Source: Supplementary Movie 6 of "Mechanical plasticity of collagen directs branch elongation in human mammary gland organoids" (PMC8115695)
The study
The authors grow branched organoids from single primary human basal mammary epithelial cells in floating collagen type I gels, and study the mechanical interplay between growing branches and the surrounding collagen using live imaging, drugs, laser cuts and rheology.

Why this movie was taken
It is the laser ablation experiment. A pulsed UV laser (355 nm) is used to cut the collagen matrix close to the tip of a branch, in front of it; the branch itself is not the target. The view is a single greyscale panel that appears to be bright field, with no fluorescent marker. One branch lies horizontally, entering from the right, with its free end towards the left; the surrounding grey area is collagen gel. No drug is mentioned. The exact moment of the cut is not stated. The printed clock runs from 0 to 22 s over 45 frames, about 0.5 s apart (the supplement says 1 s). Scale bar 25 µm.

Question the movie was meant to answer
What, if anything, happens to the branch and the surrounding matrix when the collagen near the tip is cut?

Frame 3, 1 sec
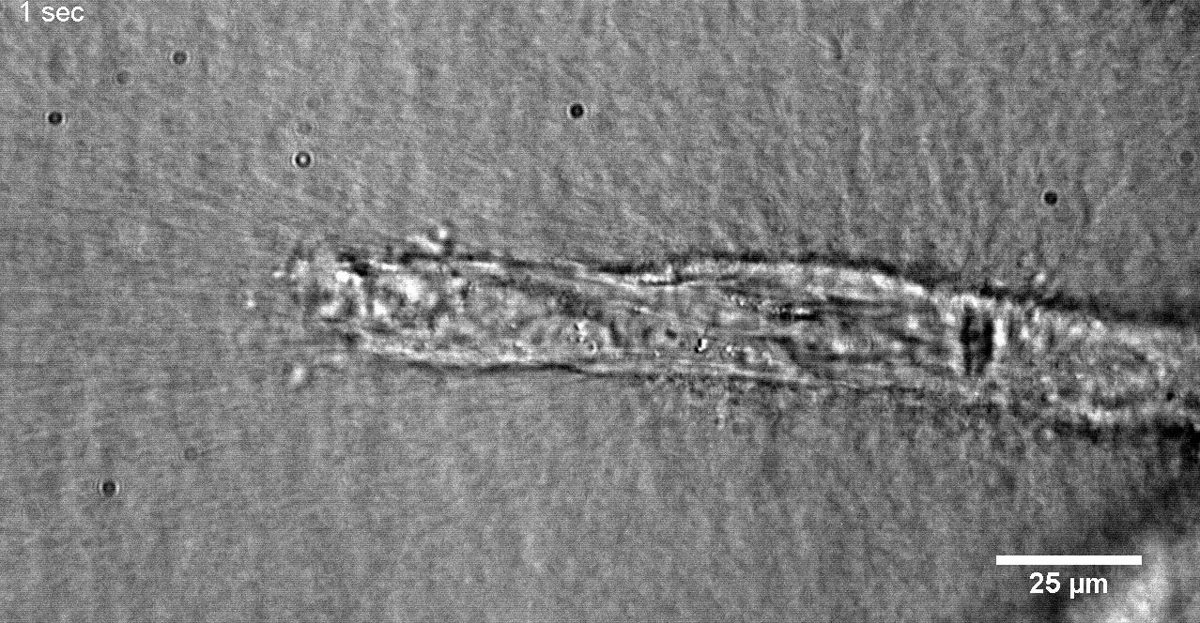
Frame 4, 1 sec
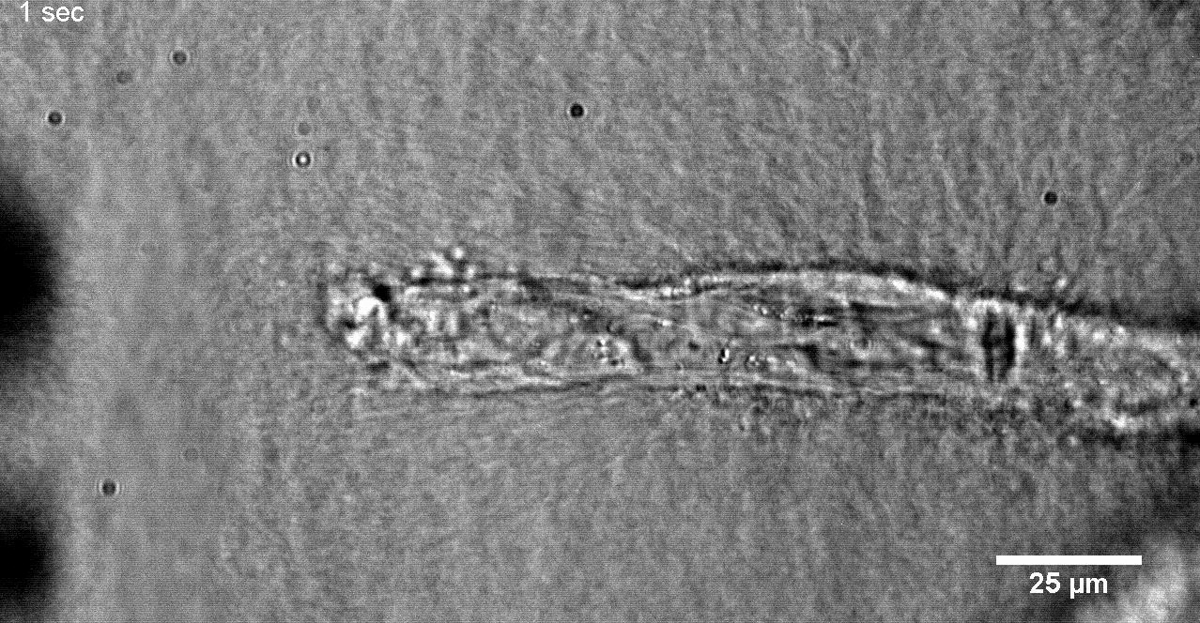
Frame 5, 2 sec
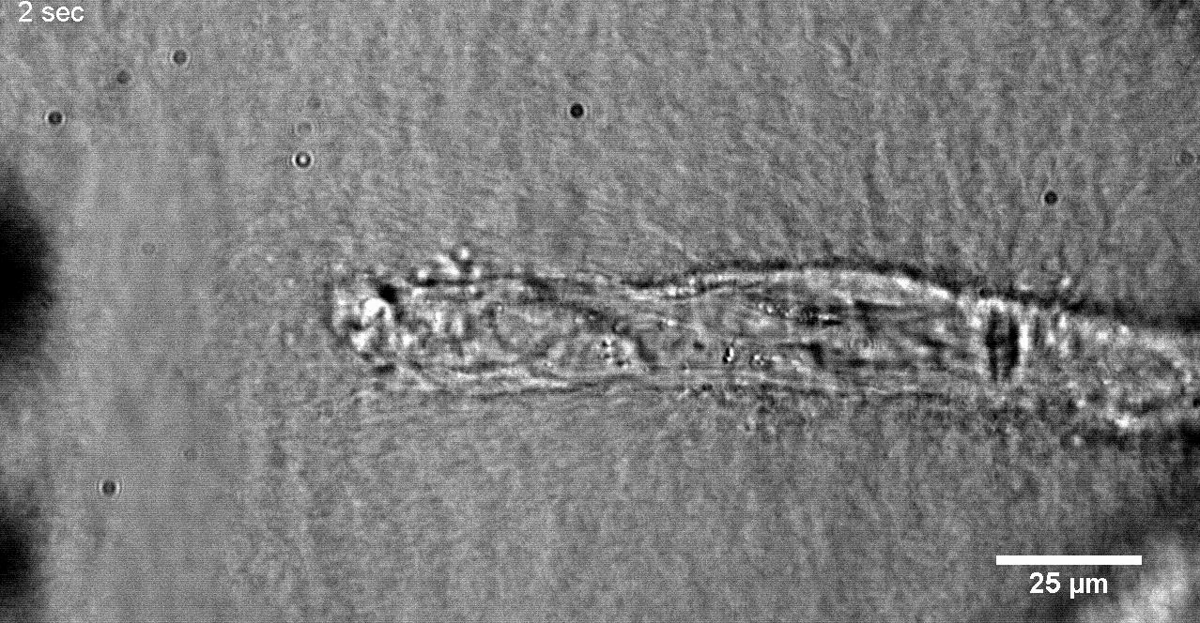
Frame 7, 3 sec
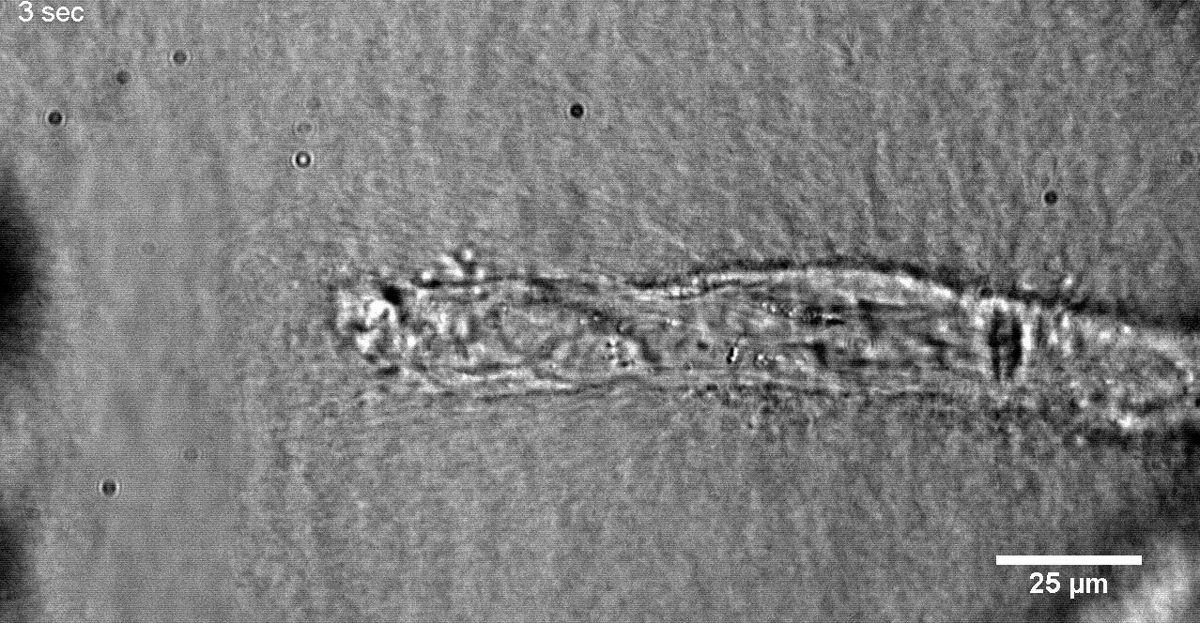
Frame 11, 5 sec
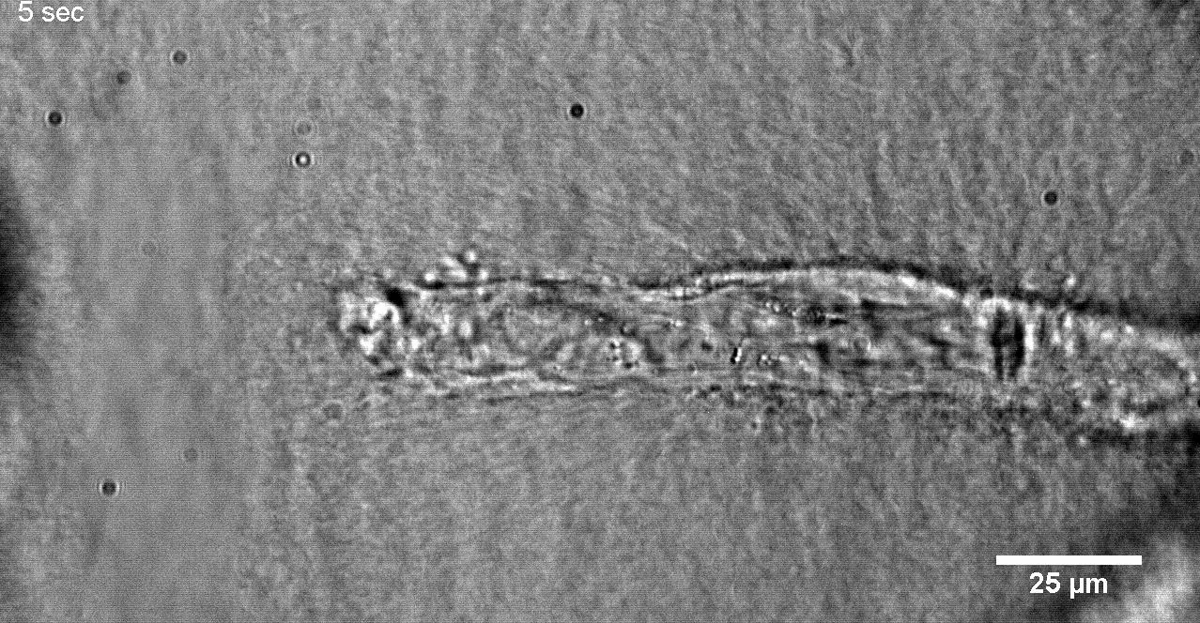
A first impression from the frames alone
The branch slides back almost as a rigid rod, so the stored strain that drove it probably lies behind the field. Seen: tip and bar retreat by nearly the same distance at the same time, with only about 1 µm shortening between them (earlier notes). Inference: if the visible branch had been the stretched spring, the tip should retreat more than the bar. Near-uniform translation puts the shortening behind the bar, in the organoid body, the branch base or the gel held by the rear flanks. The visible part then acts as a stiff, or actively length-holding, cable. A rod pushed from the front would also translate, so this pattern alone does not prove tension.

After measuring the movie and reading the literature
Cut branch recoils with little visible shortening
In one filmed breast-organoid branch, cutting the collagen ahead of the tip made everything in view move back together, with at most about 1.5% shortening inside the visible branch; the gel beside its rear moved back too, while the gel below its front half at first lagged behind.

This is one branch and one cut. The tests that would locate the stored strain (a view of the organoid body, a cut in branch-free gel, a contractility block) cannot be run on these files.

When the collagen ahead of the tip is cut, between frames 3 and 4, the branch jumps back and then creeps. Before the cut nothing moves measurably. The first reader is right that tip and bar retreat together: 4.6 and 3.9 µm at once, 7.45 and 5.8 µm by frame 17. At least three quarters of the tip's axial movement is already present over 100 µm behind it.

'Almost as a rigid rod' holds best for the first instant. Immediate shortening is 0.5% by one tracking and 0.05–0.24% by another, so it may be nil. It then reaches 0.7–1.3% by frame 7 and 1.5% by frame 17, and eases to 1.2% by the end. The front also swings sideways by 5–6.6 µm, against about 1 µm at the bar. And the gel is not still. Below the branch it moves with the rear half (7 of 7 columns) but lags the front half by 1.2–2.7 µm (7 of 7). Above, it lags everywhere (14 of 14), gradually.

A bubble push is unlikely: the bubbles are gone by frame 19 while the branch keeps retracting. A uniform stage shift cannot make these gradients, though a small one could be hidden. In another study cell-free collagen did not recoil after cutting, which favours cell-made tension; here that is inferred.

Does the strain lie behind the field? Most of the displacement must accumulate there, but mainly because only about 150 µm of a long structure is seen. At 1.3–1.5% strain another 390–460 µm of ordinary branch would suffice, and a branch in Movie 5 spans about 640 µm. The immediate strain is too small for that account, and lower rear gel moves slightly more than the branch, so a concentrated source at the base or in the rear gel remains possible. An actively length-holding cable is untested.

The paper already states that the whole branch relaxes towards the body, and Fig. 3d shows the displaced bar. It plots tip position and a length change of about -7% (Fig. 3e,f). Shortening in view is several times smaller, in one branch, so how length was defined matters; I found no definition. The nearest other work is PMC4896628. What remains new is the split between translation and shortening and the uneven gel movement, both from one movie. Useful tests: the original 120–200 fps recordings, a wider field with beads, and cuts in branch-free gel.

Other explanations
1. Strain concentrated in the base, organoid body or rear gel, the visible branch a stiff cable (first reader). For: immediate strain 0.05–0.5%, none resolved at the rear, rear gel moving with or slightly ahead of the branch. Against: later shortening of 0.7–1.5% in view; a stiff inclusion or long uniform branch gives the same pattern. Zero-displacement point out of view, so untested. About 25%.
2. Retraction of pre-tensioned gel carrying the branch. For: lower rear gel moves as much as the branch or 0.2–0.4 µm more (7 of 7 columns within 0.4 µm); in the slow phase the lower gel keeps pace. Against: gel lags the branch in 14 of 14 columns above and 7 of 7 front columns below. PMC4896628 saw no retraction after cutting cell-free collagen, another setup. About 15% as the whole story; a likely contributor.
3. Push by laser bubbles. For: bubbles appear with the jump. Against: dark area falls from 10,940 px at frame 4 to 200 by frame 15 and 0 by frame 19 while the branch keeps retracting; off-axis gel moves more at the rear than near the cut. Gel left of the cut moves left, but that could be gel following the shrinking bubbles and several of those matches are weak, so I do not count it. About 3%.
4. Stage jump or refocus. Fixed dust shows still optics, not a still sample. A uniform shift cannot make the gradients, but up to ~0.5 µm axially and ~1 µm sideways could hide in the jump. About 2%.

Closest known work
Nearest: PMC8115695 (source, passages opened): same recoil and 'whole branch' wording. PMC4896628 (opened): laser cuts in collagen beside tumour spheroids; fast then decaying retraction, mean strain 11% (n = 14), none in cell-free gel. It measures fibres, not a branch.
Left as new: only the split between translation and shortening inside the branch, and the uneven gel movement along it.
PMC10903482 (opened): back-and-forth migration in the same organoids; no ablation match. PMC9445099 (opened): branched pancreatic organoids; no laser-cut passage found. PMC6414652 (opened): single-cell matrix recoil after adhesion failure; different cause. PMC7612858 (alveologenesis, same system): tried, not available, so overlap there is unchecked.

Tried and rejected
Frame-by-frame chained tracking froze after about frame 17 (sub-pixel locking); replaced by key-frame chaining. Narrow search windows clipped the tip's sideways movement at 4.34 µm; widened. Zero-displacement points near dust or the scale bar are fixed-pattern locks and were ignored. Gel ahead of the tip could not be tracked across the cut. Whether tip or rear moved first cannot be tested: about 60% of the bar's movement is over in the first post-cut frame. Tip-cell strain of -4 to -6% is not relied on, because the tip changes appearance. My earlier claims that 0.5% immediate shortening is firm, and that leftward gel movement shows the cut opening, were withdrawn after a check and a reread of a check.

